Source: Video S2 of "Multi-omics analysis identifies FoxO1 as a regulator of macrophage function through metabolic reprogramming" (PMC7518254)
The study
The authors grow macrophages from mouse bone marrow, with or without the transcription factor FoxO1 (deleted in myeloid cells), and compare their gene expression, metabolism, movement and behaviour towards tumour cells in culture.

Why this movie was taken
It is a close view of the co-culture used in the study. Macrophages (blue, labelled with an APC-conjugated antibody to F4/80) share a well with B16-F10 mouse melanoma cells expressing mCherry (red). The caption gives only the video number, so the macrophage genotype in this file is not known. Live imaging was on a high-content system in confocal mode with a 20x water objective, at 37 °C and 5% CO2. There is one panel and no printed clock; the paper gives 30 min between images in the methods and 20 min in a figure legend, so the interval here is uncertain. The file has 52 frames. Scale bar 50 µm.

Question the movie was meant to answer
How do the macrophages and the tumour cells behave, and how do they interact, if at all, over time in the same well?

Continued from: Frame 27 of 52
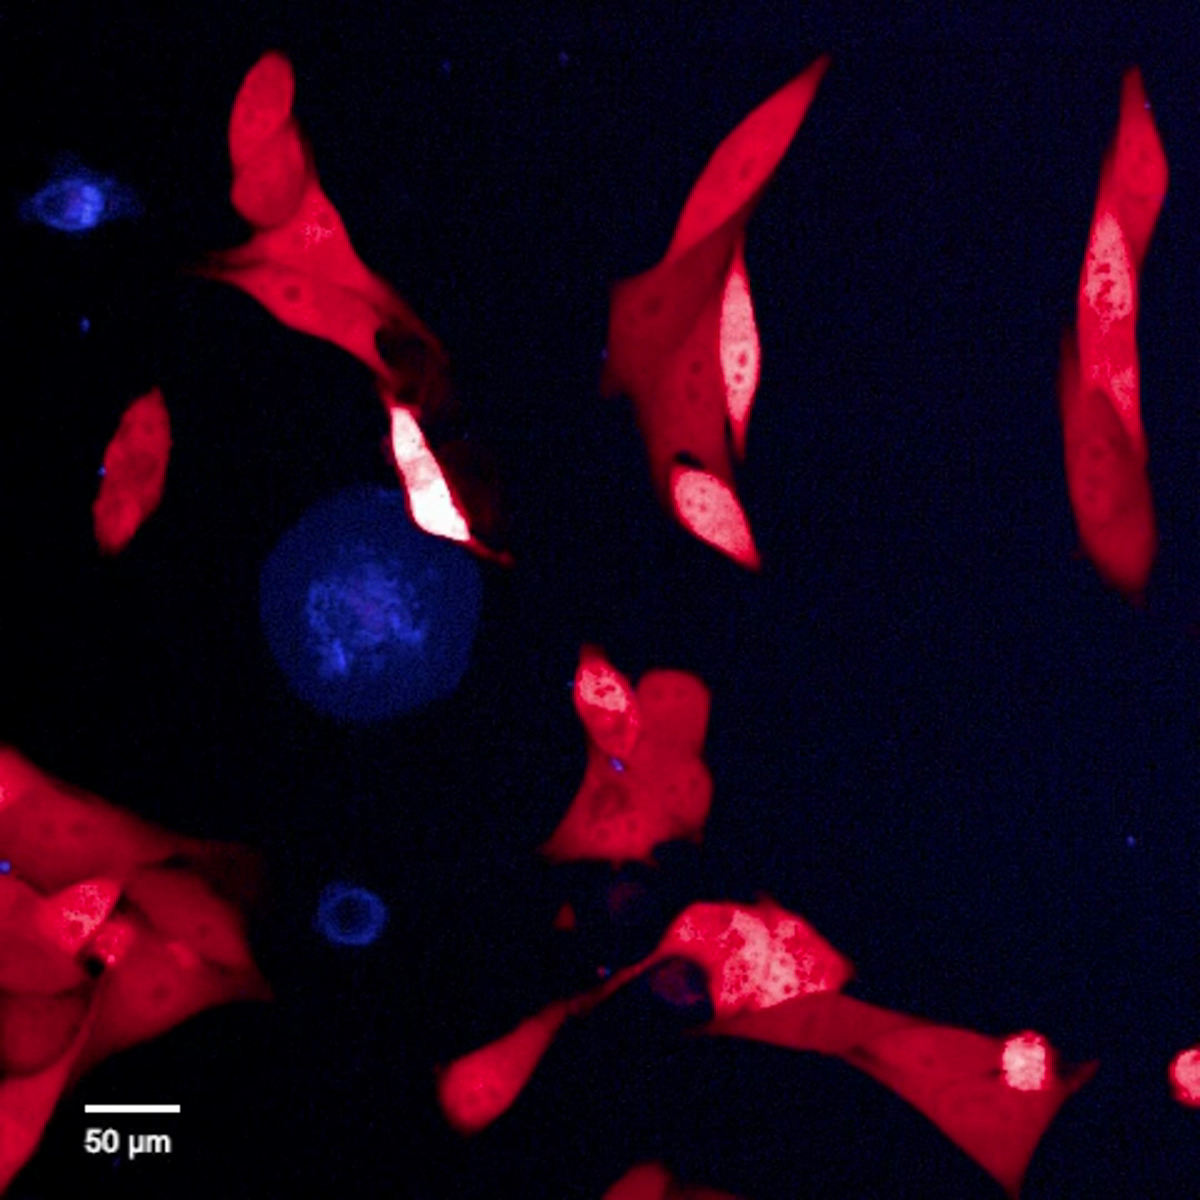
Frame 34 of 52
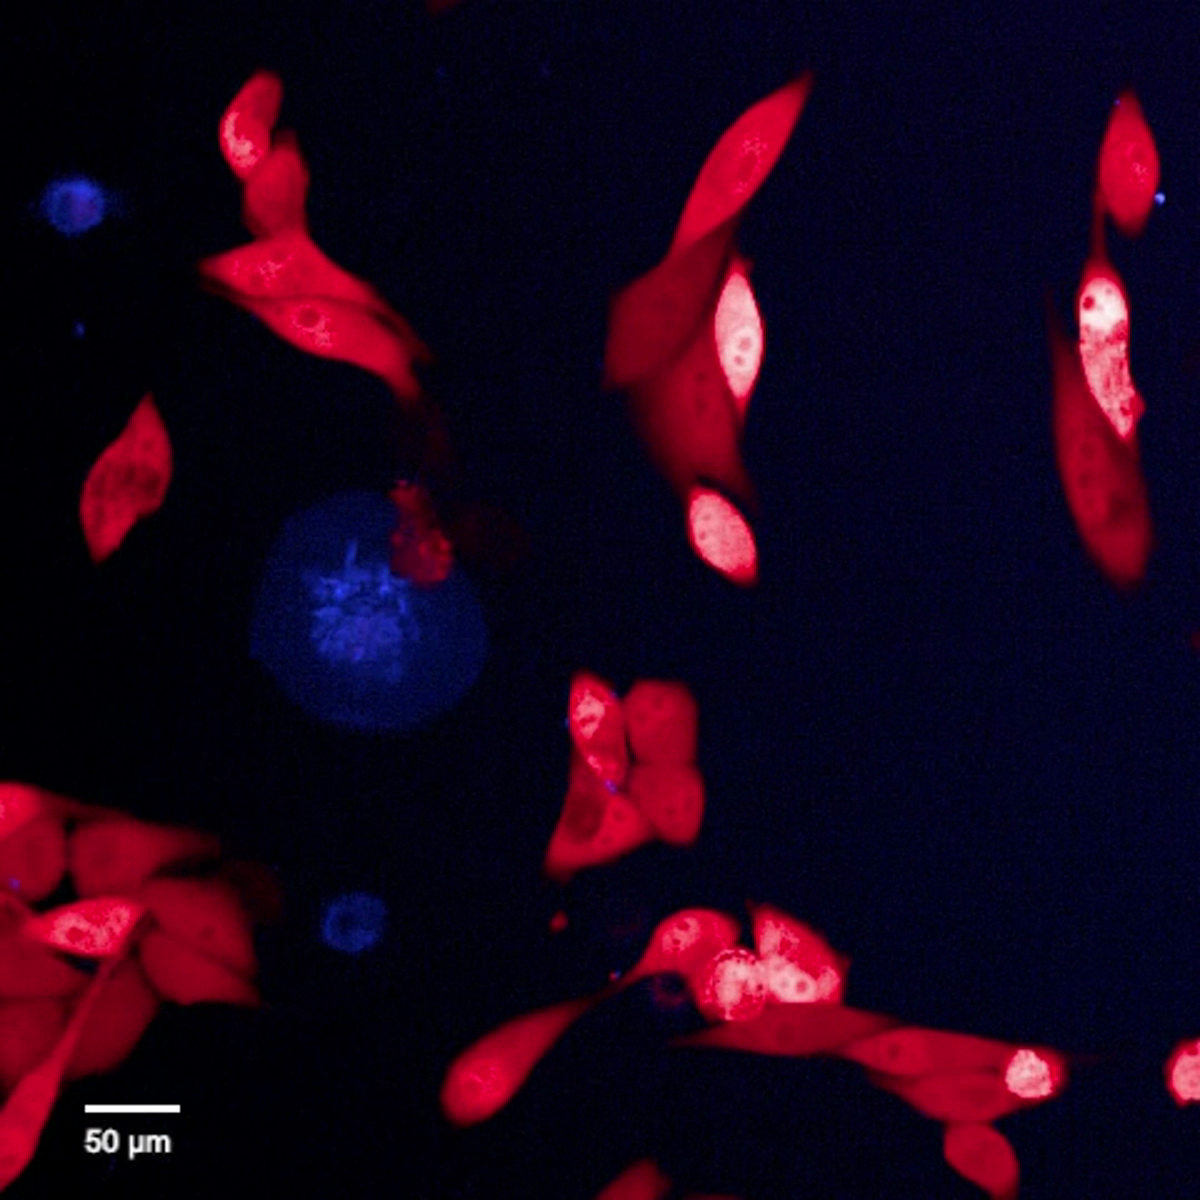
The brightest melanoma cell dies on the rim of the disc-shaped macrophage, which rules out mitotic rounding. It retracts its upper end slowly, becoming a compact body by frame 33, then loses nearly all its mCherry within one interval, leaving a dim, lobed remnant in place. Slow shrinkage followed by sudden emptying fits membrane rupture and leakage of cytosolic mCherry, probably secondary necrosis after apoptosis, although the main body could have detached. Rapid engulfment is less likely: mCherry tolerates acidic phagosomes fairly well, yet the macrophage's core gains no clear signal. The macrophage neither wraps the cell nor moves much, so contact alone does not make it the killer.

In the chain farthest from any visible macrophage, the middle cell also contracts and brightens by frame 34, pulling away from its upper neighbour; this may be stress or early death without macrophage contact. Proliferation continues beside the shrunken daughter at the end of the lower chain. A spread, fan-shaped cell narrows at frame 32, rounds up at frame 33 leaving retraction fibres, and by frame 34 is two lobes meeting at a narrow neck, as expected of mitosis completed within about two intervals. The ruffled macrophage draws in its protrusions, and the small one remains rounded.

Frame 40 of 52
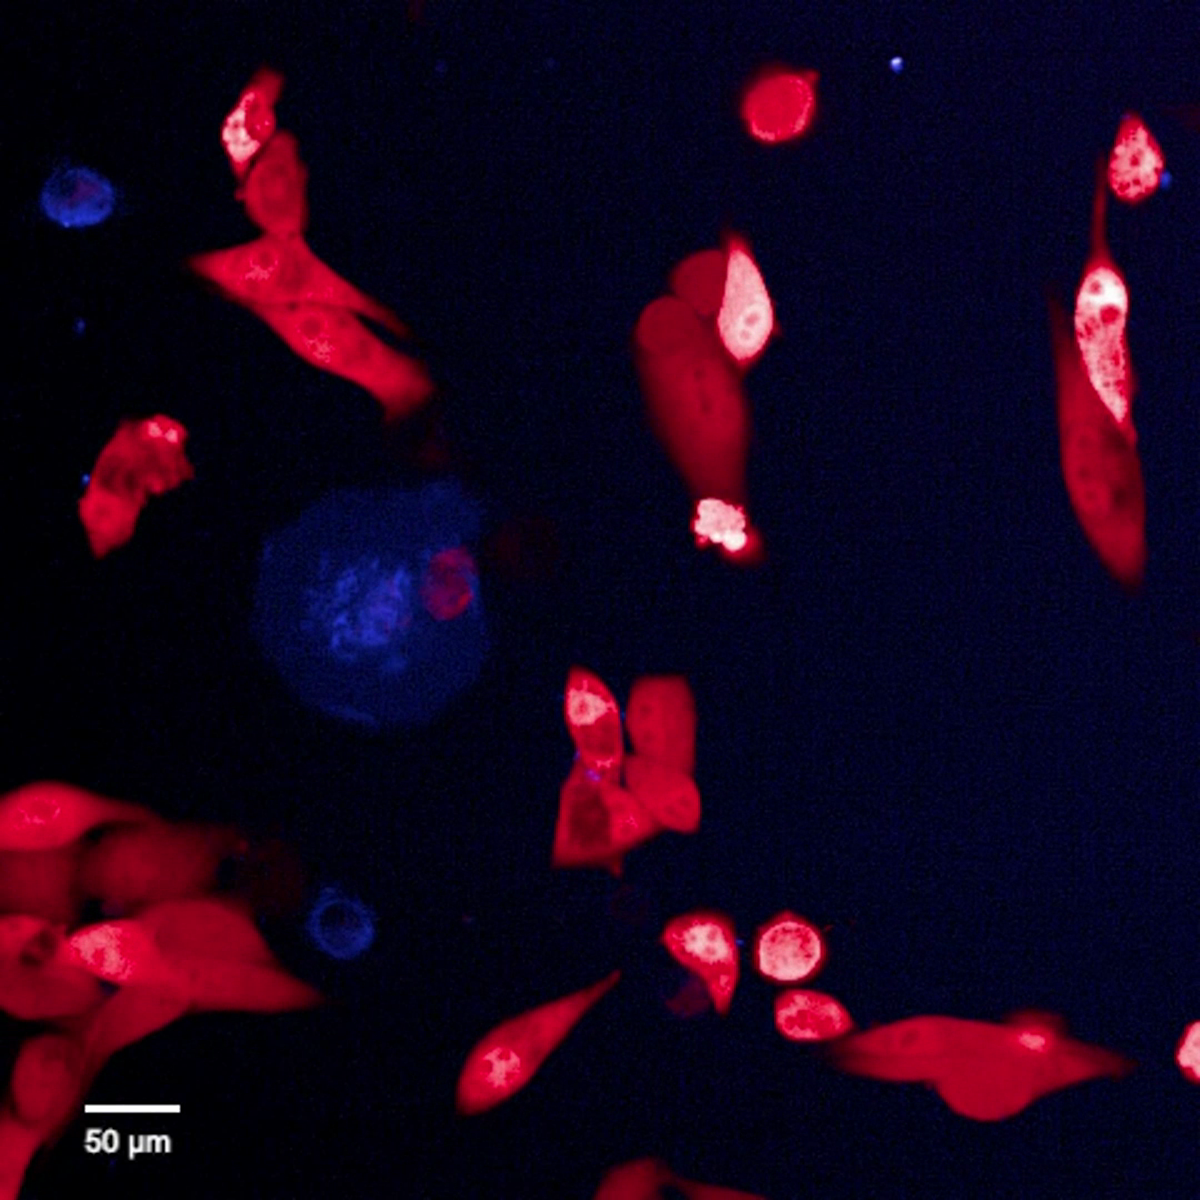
The disc-shaped macrophage now appears to take up the dead melanoma cell on its rim. The dim, lobed corpse still straddles the edge at frame 34. Around frame 37, bright F4/80 membrane reaches toward it, and by frame 38 it is a compact, rounded body inside the macrophage's outline, with the lamella bulging past it by frame 40. This fits efferocytosis: actin-driven membrane wraps a corpse that probably exposes eat-me signals. Overlap in depth remains possible. Uptake follows death, so it suggests scavenging rather than killing.

Melanoma cells are also failing without visible macrophage contact. The compact cell at the foot of the upper central group rounds at frame 39 and blebs violently by frame 40, as in apoptosis; the isolated cell turns knobby too. The group's top spindle detaches and stays rounded without dividing, while cells in the lower cluster shrink and separate. Culture stress, including phototoxicity, or soluble factors could contribute. Proliferation probably continues: a dim cell rounds at frame 35, and two round bodies are visible by frame 39.

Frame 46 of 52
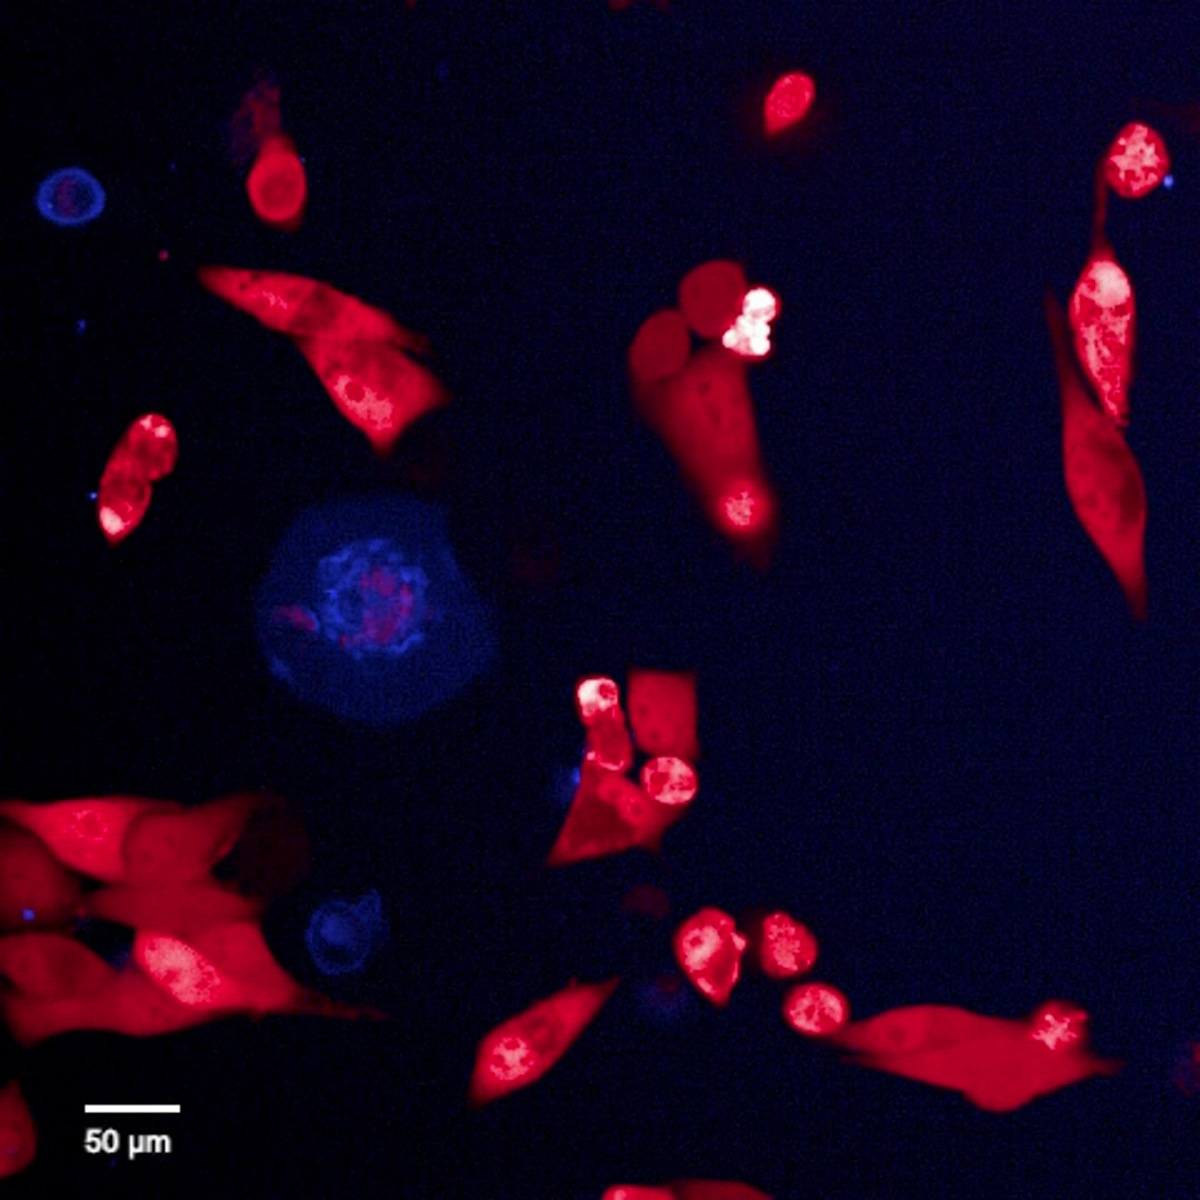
The disc-shaped macrophage is now processing the melanoma corpse, so uptake becomes much more likely than overlap in depth. Between frames 40 and 41 the F4/80-rich core swings to the corpse's side of the cell as the corpse breaks into mCherry patches mixed with it. By frame 44 core and patches have returned to the centre together. The total mCherry in the macrophage hardly changes, as expected if the same material is redistributed. This fits a phagosome meeting the endosome-rich cell centre and being carried inward, probably along microtubules; large phagosomes do move persistently inward in other macrophages (PMC5719076). At frames 44-46 a smaller mCherry-positive body leaves the core toward the opposite margin.

Melanoma cells meanwhile die faster than macrophages visibly reach them. The blebbing cell at the foot of the upper central group becomes smooth, then loses most of its mCherry by frame 44. Its bright neighbour shrinks at frame 44 and blebs by frame 45. The topmost cell of the upper chain and the second daughter from the lower chain's early division both fade to ghosts at frame 44. None has visible F4/80 contact, favouring shared stress or soluble factors. In the large group one cell rounds at frames 41-43 and is gone by frame 46, while its neighbours stay spread. No division is clear. One small macrophage extends a lobe without travelling.

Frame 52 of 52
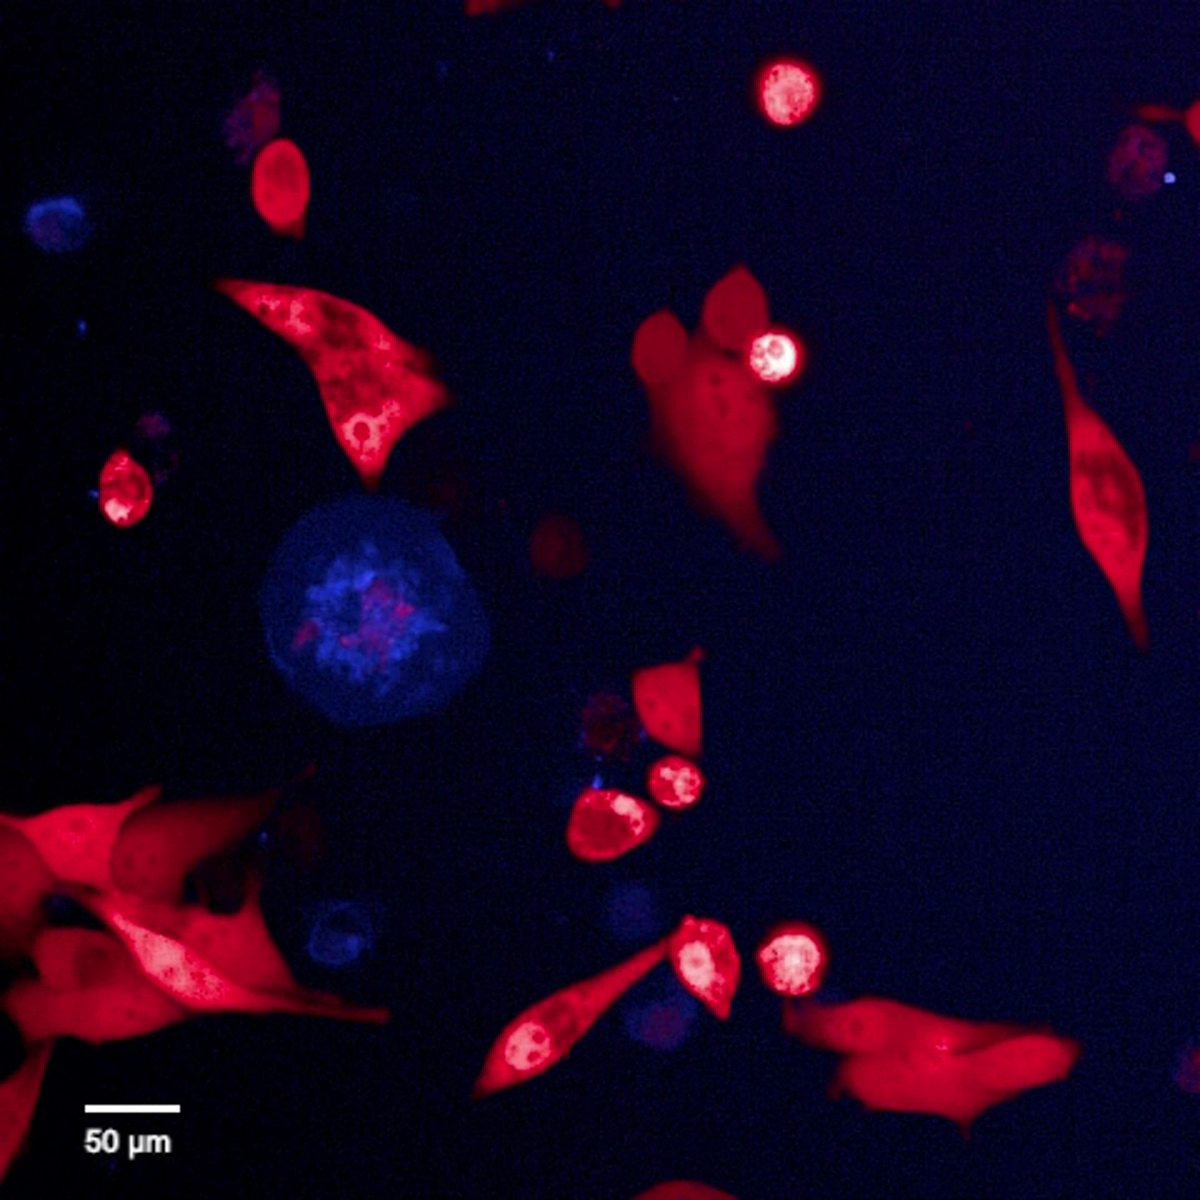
Melanoma death now ends repeatedly in membrane failure, mostly away from macrophages. In the rightmost chain the top cell loses nearly all its mCherry around frame 48. The middle cell swells and smooths at frame 50, then is a ghost at frame 51, fitting osmotic swelling, rupture and leakage of cytosolic mCherry (secondary necrosis). One of the paired isolated cells empties by frame 47. The blebbing cell on the upper central group becomes a smooth ball by frame 48 but keeps its mCherry. Older ghosts carry weak antibody signal while those emptied at frame 51 do not, so this is probably antibody slowly binding dead cells and does not by itself identify macrophages.

In the central cluster a rounded cell empties at frame 47, another at frame 51, and a third rounds up, some near residual F4/80, so contact effects remain possible there. The wedged macrophage shows a broader F4/80 patch by frames 51-52. The disc-shaped macrophage stays put, retaining mCherry patches in its core and one body near its margin, consistent with slow digestion, while a spread tumour cell reaches its rim unharmed. Overall, the movie supports local scavenging better than active hunting; without genotype or a tumour-only control, neither FoxO1 nor the cause of death can be assigned.

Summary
Melanoma cells proliferate and then die, while macrophages probe locally and at least one takes up remains. Times assume 20-30 min per frame.

Until about frame 14 (4-6.5 h), attached mCherry cells divide repeatedly, even beside a macrophage. Most macrophages extend and withdraw lobes around nearly stationary bodies; one very probably lies beneath a dim tumour cell by frames 6-8. From frames 20 to 25 (6-12 h), that cell fragments in an apoptosis-like way around it, while a cell in the large lower group collapses and a chain-end daughter shrinks without visible macrophage contact. The disc-shaped macrophage spreads until it touches the brightest melanoma cell, which contracts by frame 27 and loses most of its mCherry by frame 34 (11-16.5 h). At least one more division follows, at frames 33-34. F4/80 membrane reaches the corpse around frame 37. The corpse lies inside the macrophage's outline by frame 40, then breaks into patches in its core, consistent with efferocytosis.

From frame 39 (13-19 h), deaths become frequent: many melanoma cells round, bleb or empty, mostly without visible macrophage contact. The area they cover rises from about 14% to 17% of the field by frame 20 and falls to about 12% by frame 52 (17-25.5 h).

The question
The movie answers this partly. The tumour cells divide, rearrange and later die, whereas the macrophages barely travel and show no pursuit. Contact is often harmless: cells beside the wedged macrophage stay intact through frame 27, the dim cell survives for many frames above its macrophage, and a spread cell reaches the disc-shaped macrophage unharmed at frame 52. The clearest interaction is uptake after death (frames 34-46, with mCherry patches still in the core at frame 52). Frames 20-27 show a death in contact with a macrophage, but deaths elsewhere in the same period weaken any claim of contact killing. Soluble factors, culture stress or phototoxicity could explain the rest. In the paper's two wide-field co-culture movies, which contain many macrophages, tumour cells instead grow toward confluence, so decline is not an inevitable result of co-culture. Few macrophages, unknown genotype and no tumour-only control prevent any conclusion about FoxO1.

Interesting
1. The disc-shaped macrophage widens from about 82 µm at frame 1 to 120 µm at frame 27 by the scale bar, doubling its area before uptake while its F4/80 signal per unit area nearly halves. It may be a multinucleate or polyploid giant cell, or a strongly adherent one that flattens. The spreading is certain and the identity a guess. Absolute sizes are doubtful: rounded melanoma cells measure about 36 µm by the same bar, so the bar may overstate size; relative to them the disc reaches over three cell diameters. Nuclear and membrane dyes would test it.

2. Several melanoma cells contract and brighten long before they suddenly lose mCherry. This suggests apoptosis progressing to membrane rupture; I am moderately confident. Annexin V, a caspase reporter and a membrane-impermeant DNA dye would order the steps, while tumour-only wells at different light doses would test the cause.

3. Ingested mCherry persists in the macrophage core from frame 41 to the end (3.7-5.5 h), falling only slightly, while most other corpses remain uncleared. mCherry is known for persistent fluorescence in lysosomes (PMC3931630), so slow loss need not mean failed digestion; poor motility may limit clearance. I am moderately confident about persistence and unsure of the cause. LysoTracker, a pH-sensitive tumour label and added apoptotic cells would separate these, with an isotype control because ghosts also bind antibody weakly.

